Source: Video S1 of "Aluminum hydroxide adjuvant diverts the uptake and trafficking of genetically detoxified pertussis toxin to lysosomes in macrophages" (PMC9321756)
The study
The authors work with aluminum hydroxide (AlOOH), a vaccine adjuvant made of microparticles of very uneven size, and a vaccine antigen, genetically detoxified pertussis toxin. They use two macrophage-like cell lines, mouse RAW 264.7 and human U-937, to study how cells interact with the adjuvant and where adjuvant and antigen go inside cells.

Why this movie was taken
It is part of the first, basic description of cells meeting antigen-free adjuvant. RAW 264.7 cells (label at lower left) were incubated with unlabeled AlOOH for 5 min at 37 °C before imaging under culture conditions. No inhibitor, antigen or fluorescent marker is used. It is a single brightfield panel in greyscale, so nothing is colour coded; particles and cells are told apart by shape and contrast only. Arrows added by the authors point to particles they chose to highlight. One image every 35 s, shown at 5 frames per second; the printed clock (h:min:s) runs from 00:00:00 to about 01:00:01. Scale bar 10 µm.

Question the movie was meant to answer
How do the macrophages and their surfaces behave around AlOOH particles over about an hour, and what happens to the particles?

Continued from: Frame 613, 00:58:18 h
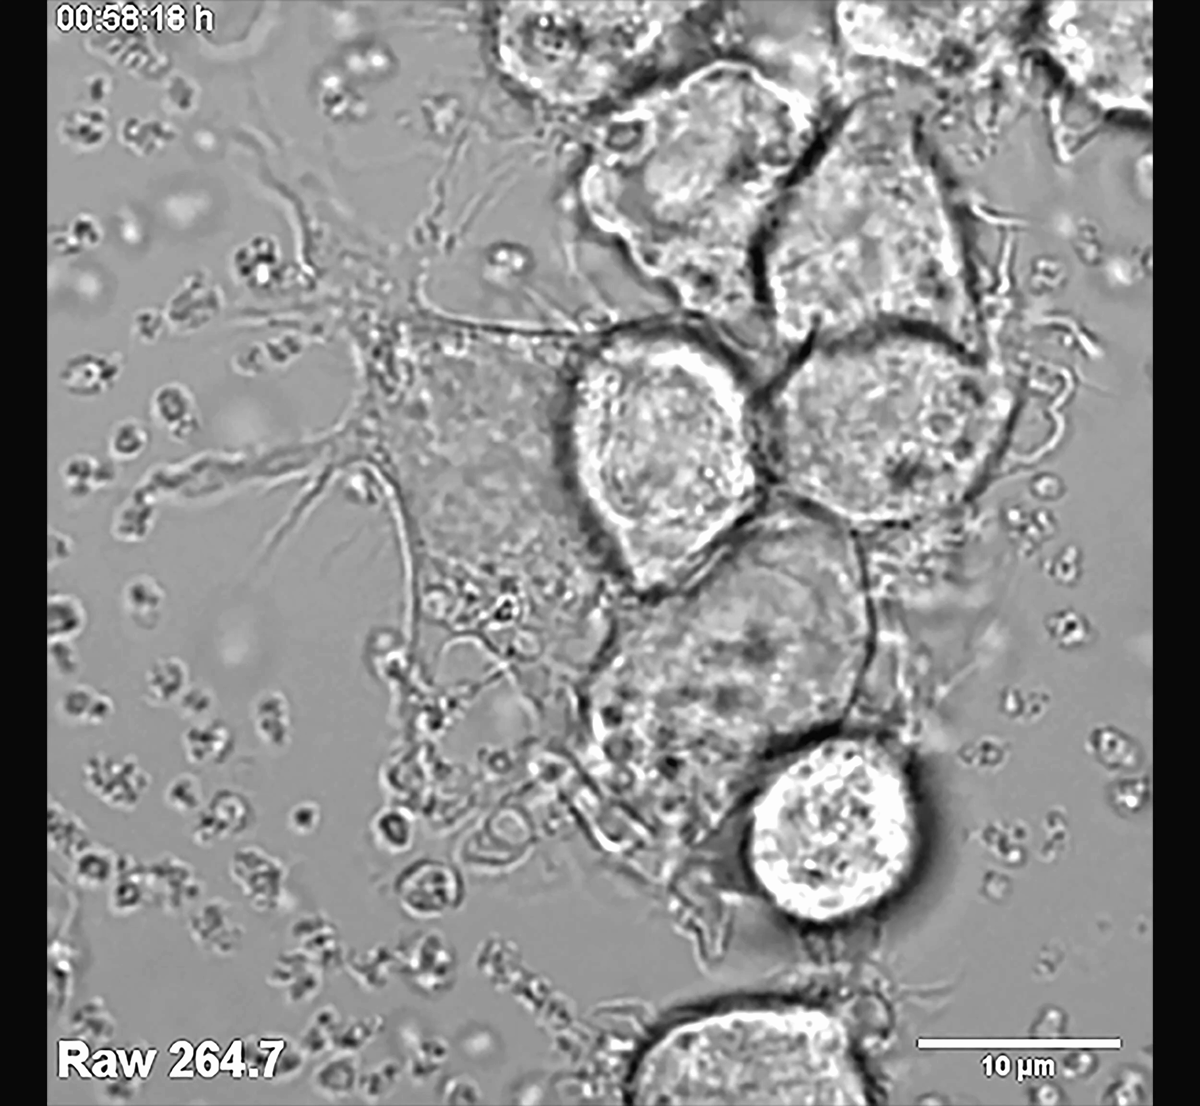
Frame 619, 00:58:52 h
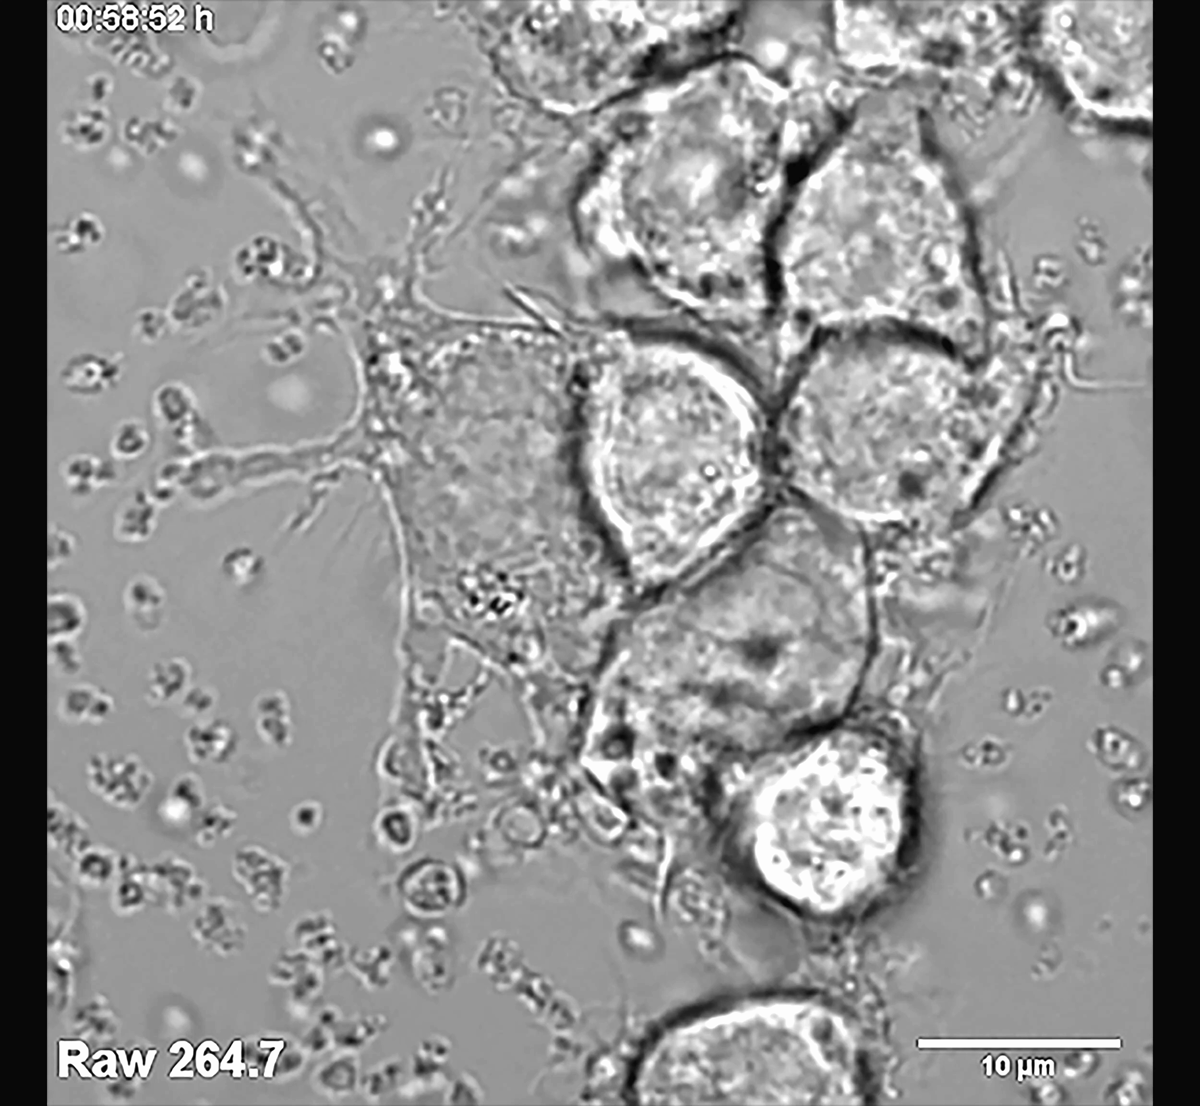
The contracted lower macrophage starts to yield again within 35 s: its bright sphere flattens into a lopsided body that widens toward its neighbour, and the skirt around it thickens. Another cycle of cortical relaxation and re-spreading is probably beginning, though one frame cannot establish a rhythm.

The adjoining lower cell now shows two or three dark round bodies of about 1–1.5 µm in its corner beside the tangled folds. These are plausible AlOOH-containing phagosomes, but dark bodies were already there and its nuclear outline has sharpened too, so focus contributes.

On the opposite edge, the looping fold is replaced by a straight-edged advance of the cell margin, with a thin, bent strand beyond it.

In the leftmost cell, the sharp body gives way to a compact cluster of dark grains, perhaps one loaded compartment or several regrouping. The aggregate I thought hauled in is gone from the margin, and a similar one lies about 7 µm out, making drift more likely. The ring of about 2 µm among the folds is still round; the 3 µm body stays outside.

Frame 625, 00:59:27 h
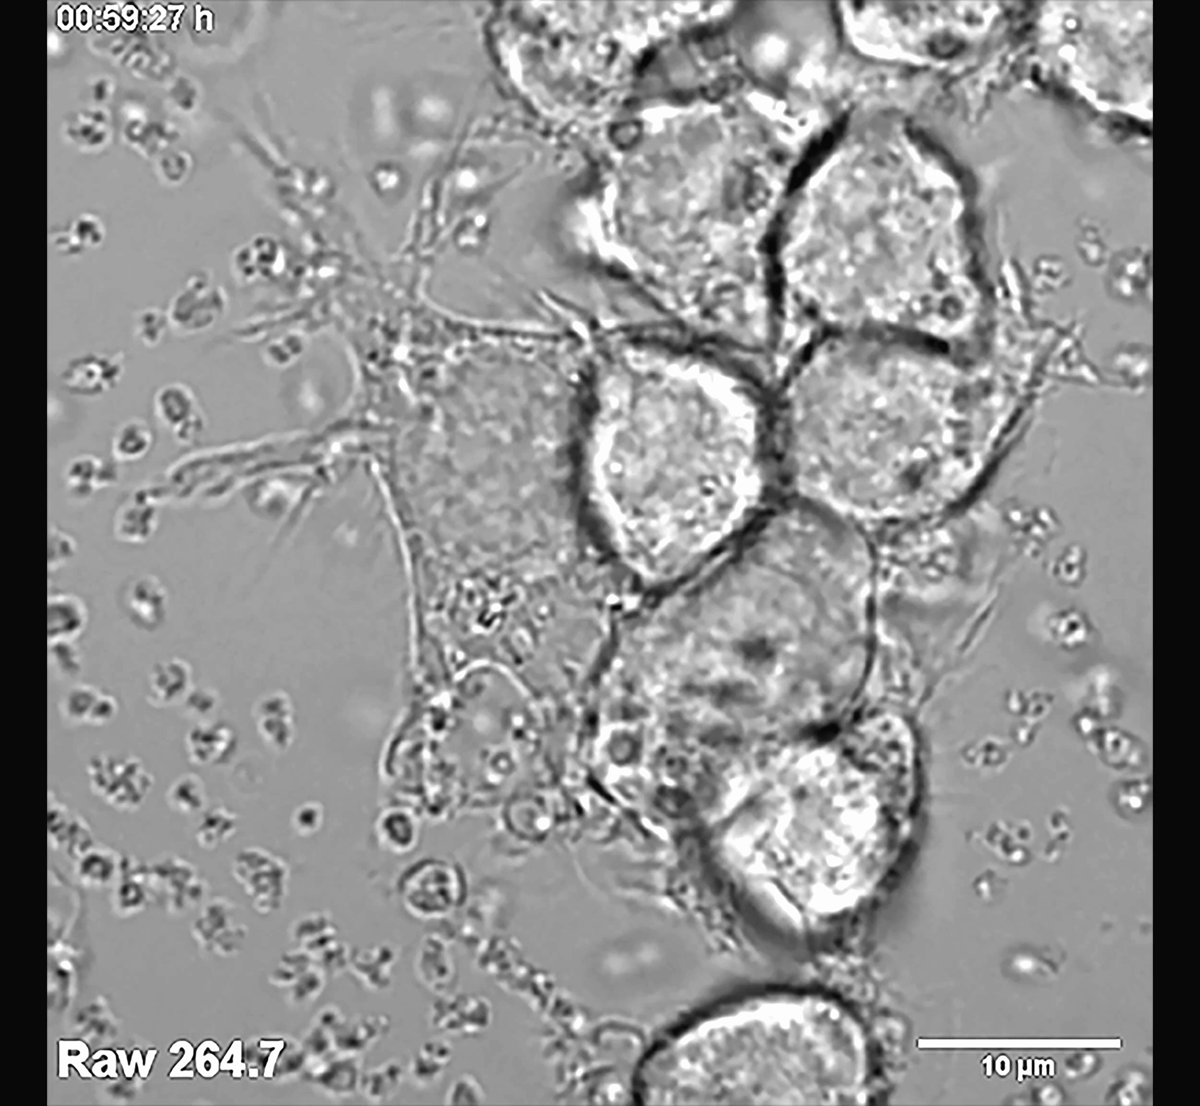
The contracted lower macrophage is re-spreading again, this time by pushing out lobes. Within 35 s a smooth-edged, granule-filled lobe of about 3–5 µm bulges along its neighbour, and a folded flap extends on the other side. Internal pressure probably drives cytoplasm out where the cortex has weakened, as in blebbing, with actin building the flap.

The leftmost cell throws an arched, ruffle-edged fold across its concave lower margin, over or around the stranded grains. This is another chance to enclose them, but they remain visible and closure is not shown. Its long process widens into parallel strands, still ending among unmoved aggregates, and its dark-grain cluster persists. The aggregate about 7 µm out has gone, supporting drift.

In the adjoining lower cell, the dark bodies now look ringed and paler, so their darkness was partly focus and is weak evidence of AlOOH cargo; vesicles of some kind remain likely. The 3 µm body stays outside.

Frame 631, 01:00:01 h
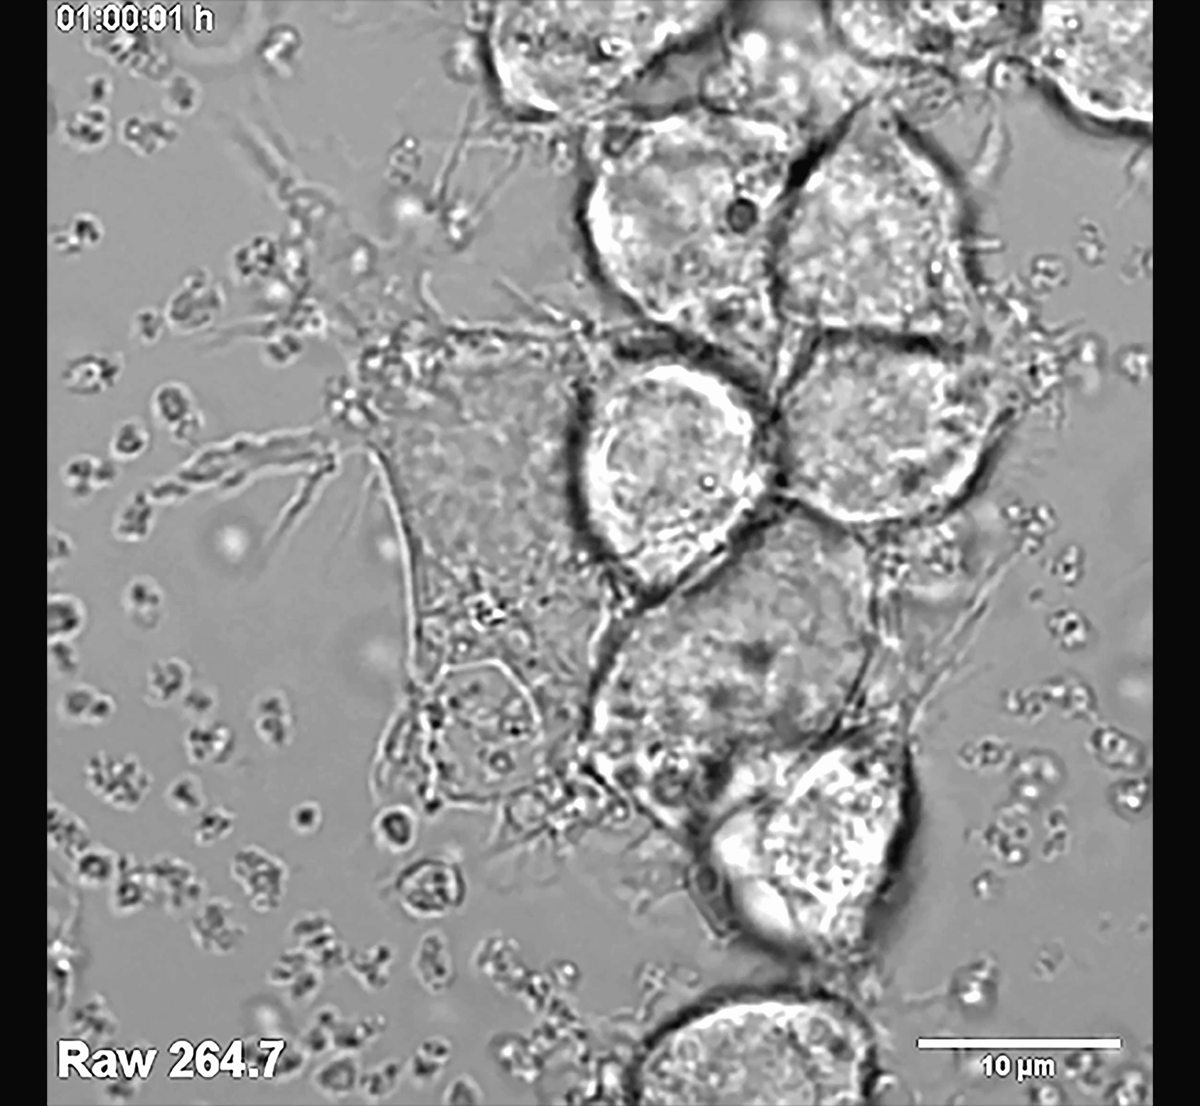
As the hour ends, the macrophages still sample far more AlOOH than they demonstrably ingest. The leftmost cell's arched fold now forms a nearly complete outline, about 6 µm across, around the grains at its lower margin. This could be a broad phagocytic cup or merely a lamella's rim, since the grains stay visible and closure over them is unproven. Its upper corner withdraws to a straighter edge, leaving thin strands, while the long process still ends among unmoved aggregates.

The upper cell smooths its ruffled edge, and a sharp, dark sphere of about 1.5 µm appears near its neighbour. I was probably too quick to discount a lasting compartment there, though focus and unseen entry leave AlOOH unconfirmed.

The lower macrophage absorbs its granular lobe and shows smooth, pale bulges on the other side, fitting bleb-like expansion. The 2 µm ring is partly hidden by crowding folds but can still be traced, almost 3 min after it became clear, so a macropinosome remains more likely than a brief curl of membrane. The 3 µm body ends outside, as do many aggregates.

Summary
RAW 264.7 macrophages continuously remodel their surfaces, probably by alternating actin protrusion with actomyosin contraction. Ruffles form within the first two minutes, before visible contact with most particles, so much of this sampling is probably constitutive. AlOOH aggregates settle around the cluster by 00:08:34. The leftmost cell then retrieves several. A process touches an arrowed cluster at 00:07:25 and draws its near grains 2–3 µm to the cell within 35 s; the rest is covered at 00:14:51 and gone by 00:16:00. A small fixed particle disappears under a fold by 00:26:52. From 00:29:43 a long process hauls a 1.5 µm particle about 6 µm to the margin in under three minutes, and a lamella then spreads past it. The opposite cell draws in an aggregate between 00:28:35 and 00:31:26. A 2 µm vacuole arises where a ruffle collapses at about 00:31 and moves 4 µm inward, probably a macropinosome. Other folds only cover particles, as withdrawals show by 00:50:52. From 00:53:09 a lower cell repeatedly contracts and re-spreads. Many aggregates remain outside at 01:00:01.

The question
The movie answers this partly. It shows clearly that the macrophages reach for AlOOH with filopodium-like strands, long processes, ruffles and sheets, and that some particles are pulled to the cell (00:07:25–00:08:00, 00:29:43–00:32:35). Several are then lost from the substrate where membrane was active, which fits uptake. It also shows that contact often fails to move particles, and that loose clusters drift in and out, so a disappearance alone is weak evidence. No particle is followed unambiguously from cup closure to an intracellular compartment, and the outline around grains at 01:00:01 is unresolved. The leftmost cell's dense body stays with that cell for most of the hour but moves back and forth without clear delivery to the nucleus. Without a control lacking AlOOH, the movie cannot show that particles stimulate ruffling.

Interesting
1. Tethers and sheets seem to do different jobs. Some grains are reeled in, but the leftmost cell's long process ends among far aggregates for more than half an hour without moving them, and the outer arrowed grain was lost only when membrane spread over it. In J774 macrophages, filopodia held surface-bound bacteria for up to 40 min without moving them, and pickup needed a lamellipodium pushed beneath (PMC3791455). In the study's companion movie with labelled actin, an AlOOH grain also stays put under a process for minutes and is lost when an actin-rich sheet spreads there. That adhesion to the substrate decides the route is a guess; comparing passivated and adhesive surfaces would test it.

2. A ringed body about 3 µm wide escapes uptake despite repeated contacts. It shifts only 1–2 µm over the hour, in small steps while folds touch it. It may be too strongly attached, poorly recognized or not AlOOH at all. Its persistence is certain, the cause is not. Labelled, size-sorted particles on different substrates would help.

3. One lower cell rounds, spreads and rounds again between 00:53:09 and 00:58:18, then re-spreads. Cortical tension pulses are likely and mitosis unlikely, but a link to AlOOH is unknown. Myosin and membrane reporters, ROCK inhibition and particle-free controls could separate contractility, blebbing and stress.

